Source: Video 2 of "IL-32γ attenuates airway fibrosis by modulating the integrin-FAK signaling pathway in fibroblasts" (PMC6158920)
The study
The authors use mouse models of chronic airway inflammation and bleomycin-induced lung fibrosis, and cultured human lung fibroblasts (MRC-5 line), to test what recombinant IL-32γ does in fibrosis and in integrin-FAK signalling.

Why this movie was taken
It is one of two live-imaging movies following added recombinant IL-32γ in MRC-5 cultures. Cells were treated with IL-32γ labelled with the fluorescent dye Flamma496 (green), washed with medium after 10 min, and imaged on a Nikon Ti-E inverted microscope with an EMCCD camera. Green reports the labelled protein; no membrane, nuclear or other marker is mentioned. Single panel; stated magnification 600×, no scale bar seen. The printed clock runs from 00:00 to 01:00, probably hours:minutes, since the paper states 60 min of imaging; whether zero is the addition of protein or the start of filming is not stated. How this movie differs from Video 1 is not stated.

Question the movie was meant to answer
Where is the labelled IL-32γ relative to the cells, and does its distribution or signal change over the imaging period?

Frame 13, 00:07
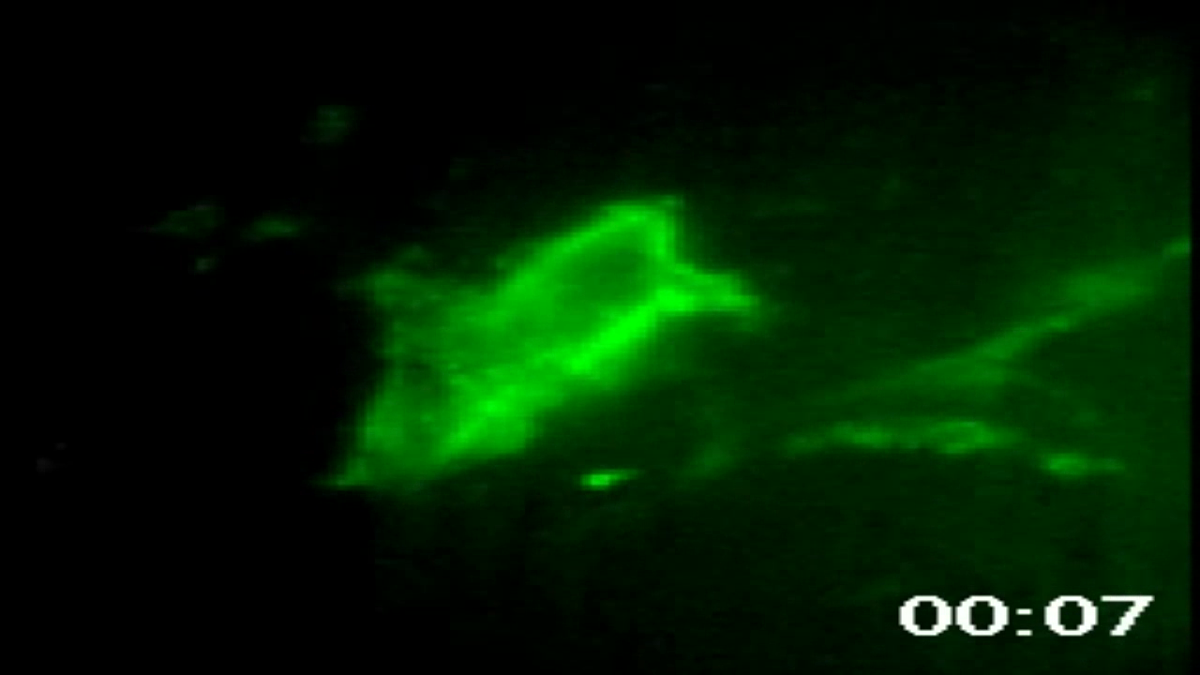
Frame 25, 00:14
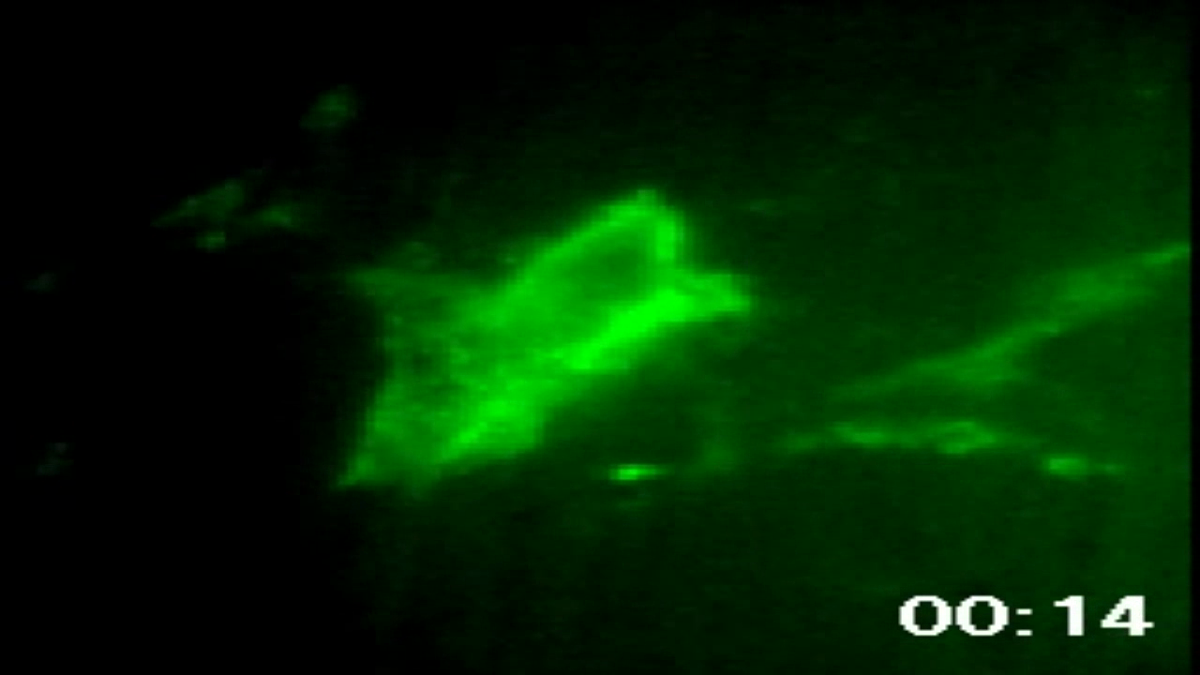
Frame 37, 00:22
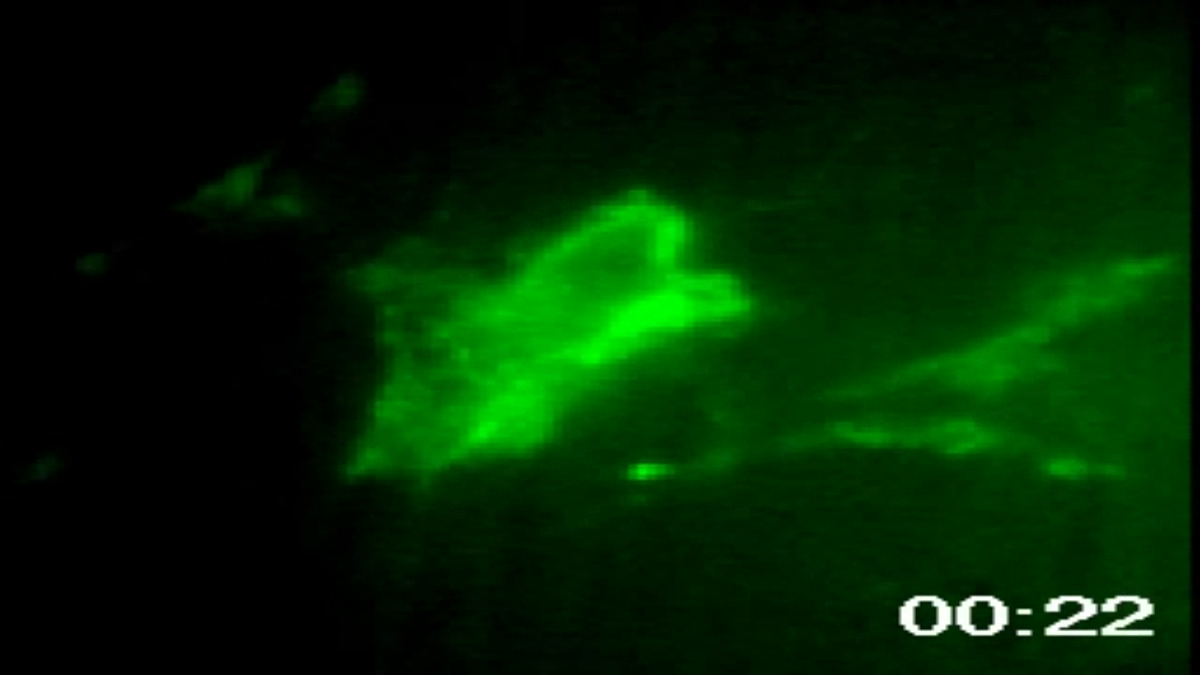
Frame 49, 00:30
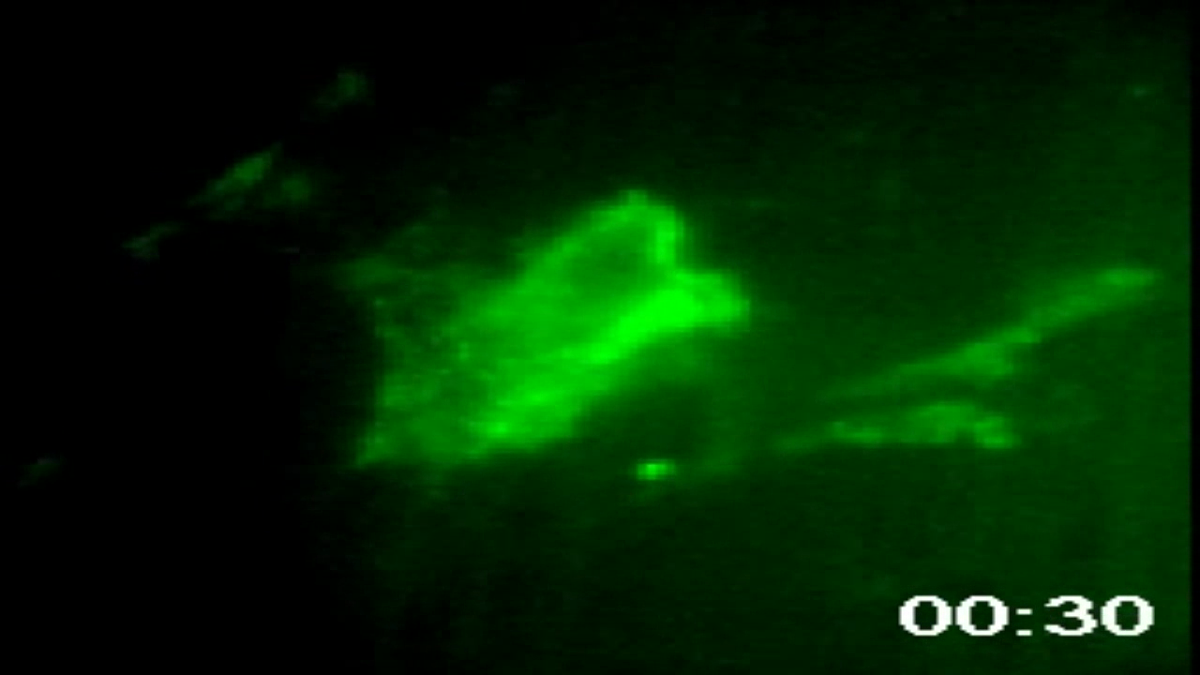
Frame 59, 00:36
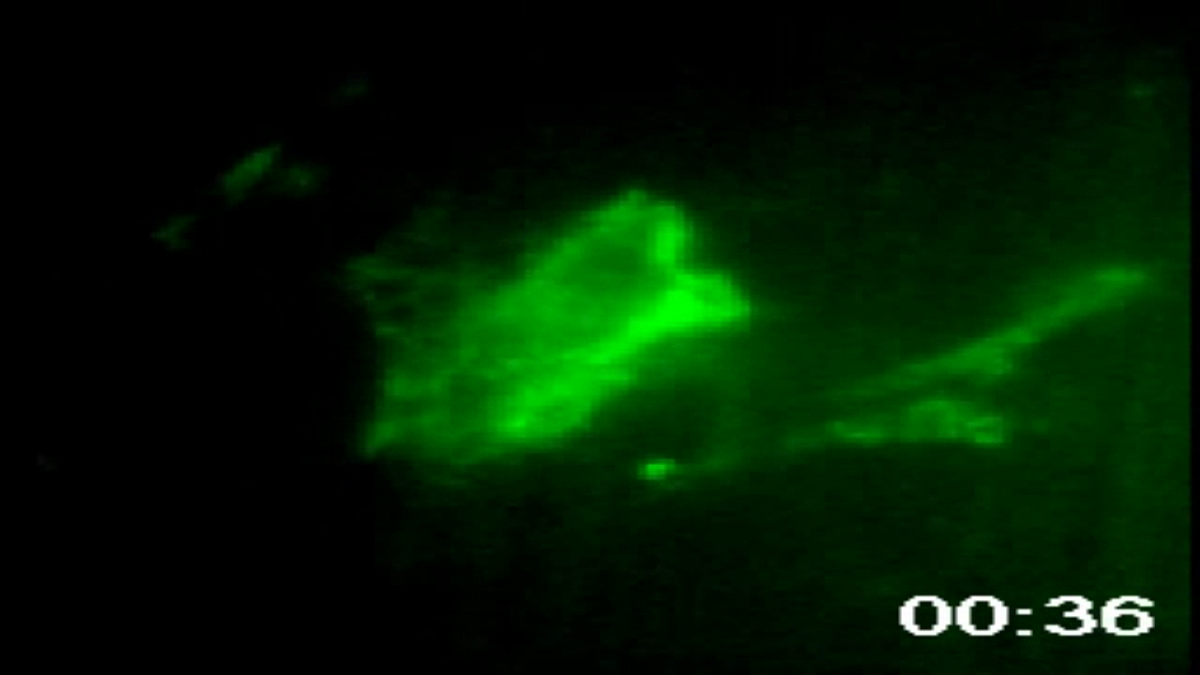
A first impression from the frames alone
The IL-32γ maximum shifts along the flank to one corner while the opposite margin loses its line of signal, a cap-like polarisation. Seen: at the start the brightest signal is mid-flank, with a clear second line on the opposite margin. By about frames 31-49 the maximum has moved toward the gripping corner. By frames 71-77 it is a compact spot at that corner, and the opposite line is gone. Established: surface-bound ligands that cross-link receptors can be swept to one pole by cortical actomyosin flow (capping), and ligand-bound integrins can be carried with actin. Inference: IL-32γ may be a surface ligand being gathered toward a contractile or adhesive pole, which would explain polar redistribution without visible endocytosis. The notes treat the two margins separately. Their combined change could be one process, but changing thickness and a saturated ridge could imitate it.

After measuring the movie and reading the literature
Label gathers modestly at one corner; cap unproven
In one of two filmed lung fibroblasts coated with fluorescent IL-32γ, the bright line on the side of the cell drifts into one corner and the opposite edge loses its line, but the cell body moves the same way, so the label may simply be carried along.

The tests that would decide the cause come first: a membrane dye, an inert labelled protein and blocked contraction. None is in this paper, so the cap mechanism remains untested.

The described change is real in one cell of two. The brightest patch moves from mid-flank to the right-hand corner, and the end points are nearly free of clipping. In the middle section the opposite margin falls from nearly twice the interior to level with it. A second section had only a weak margin line from the outset, so the loss is clear along part of that edge only. The flank line itself also weakens early and at the end.

My first measurements suggested hardly any gathering. Checking them changed that. A disc fixed to the corner tip rises from 136 to 171 between frames 13 and 61, while the front stands still, and reaches 1.60 times the cell mean (1.40-1.47 with stricter outlines). Optical flow carries the flank pattern 40-48 pixels towards the corner, although tracking back from the final spot gives only 29. So some label does move towards and pile up at the corner.

Two things argue against a true cap. The interior and rear move the same way, by 25 to 47 pixels, while the tip moves about 10: the whole body is shifting against a slow corner. And the gain is local. The share of signal in the brightest 5% of the cell stays near 0.085, and the whole-cell polarity rises only from 0.028 to 0.039, nearly all in the last frames. Total signal falls by 27%. Uniform bleaching is a poor account of that, since cells on the right of the field keep their brightness.

In Video 1 the flank label also moves with the body and one margin weakens, but no corner spot forms. So 0 of 1 other cell repeats the main feature.

The upper edge broadens while the near vertical margin stays sharp, which suggests local flattening. A nearby spot widens somewhat, so mild focus change remains possible.

The paper says only that IL-32γ stays outside the cells; Fig. 6 shows this cell without comment. The nearest work opened shows β1 integrin and cholera toxin B both brightening in moving edge ruffles, so a bright edge needs no special property of IL-32γ.

I judge carriage with the contracting cell body most likely (65%), and selective gathering of IL-32γ possible (20%).

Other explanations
1. Selective gathering of IL-32γ-bound receptors (cap-like). About 20%. FOR: corner gain in absolute signal, bright flank pattern travelling to it, opposite line lost. AGAINST: interior and rear travel too; brightest-5% share and whole-cell polarity hardly change; total falls; 0 of 1 other cell. Caps usually form at the rear of a moving cell (established knowledge). Untested: density per membrane area.
2. Bleaching or loss alone, with the corner as the last bright part. About 7%. FOR: total -27%, and Video 1 loses 38% from frame 25 to 73. AGAINST: corner rises in absolute terms; the right-hand cells in the same field do not fade (p95 72 to 79, summed signal 0.99 to 1.04 million from frame 13 to 97), which speaks against uniform bleaching.
3. Imaging artefact alone (focus, clipping, haze). About 8%. FOR: right-hand haze rises and falls, also in untreated cells; a nearby bright spot widens from 211 to 279 px between frames 13 and 97, so mild focus change is possible; without background subtraction at threshold 60 front enrichment falls from 1.05 to 0.73 and returns to 0.97 (frames 1, 25, 73). AGAINST: end points nearly unclipped; near vertical margin stays sharp; corner gain holds at three thresholds with local background.

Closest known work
PMC2830936 (opened), the nearest: in Cos-7 cells GFP-β1-integrin and surface-bound cholera toxin B both brighten in edge ruffles, and integrin ruffles move inward over 30 min. Same: a surface label brightening at a cell edge, integrin or not. Differs: no IL-32, no loss of an opposite margin. Left as new: only that labelled IL-32γ shows uneven, changing margins, in one cell.
PMC11507850 (opened): review of ruffles as folded leading-edge membrane, linked to poor integrin-ligand adhesion; no IL-32.
PMC3770602 (opened): a marked receptor is not swept rearward in crawling amoebae; other organism, no added cross-linking ligand.
PMC10203490 (opened): IL-32θ A94V binds αVβ3 and αVβ6 on plates, and it cites IL-32α and β doing so; no live distribution in the passages read.
PMC6679585 (abstract only): filopodia mimic membrane domains in worm zygotes.
PMC5732150 (abstract only): CD44 capping in B lymphocytes; same named process, other cell and ligand.
Ten searches found no report of IL-32 moving or capping on live cells.

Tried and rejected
Two claims of my first draft were withdrawn. 'The band shortens and does not travel' rested on the kymograph; optical flow shows travel. 'Corner mean barely changes' came from a large region whose mask took in dim haze; a tip-anchored disc shows a gain. Optical flow has limits: it cannot see motion along a uniform ridge well, its corner track slid to the dim edge, and backward tracking from the final spot gave a smaller shift of 29 px. Rejected: clipping as cause. Stage drift is unlikely, as neighbours gave inconsistent shifts; the unmoving spot may be camera dust. Some edge windows in a check cut off the margin and were replaced by a check.

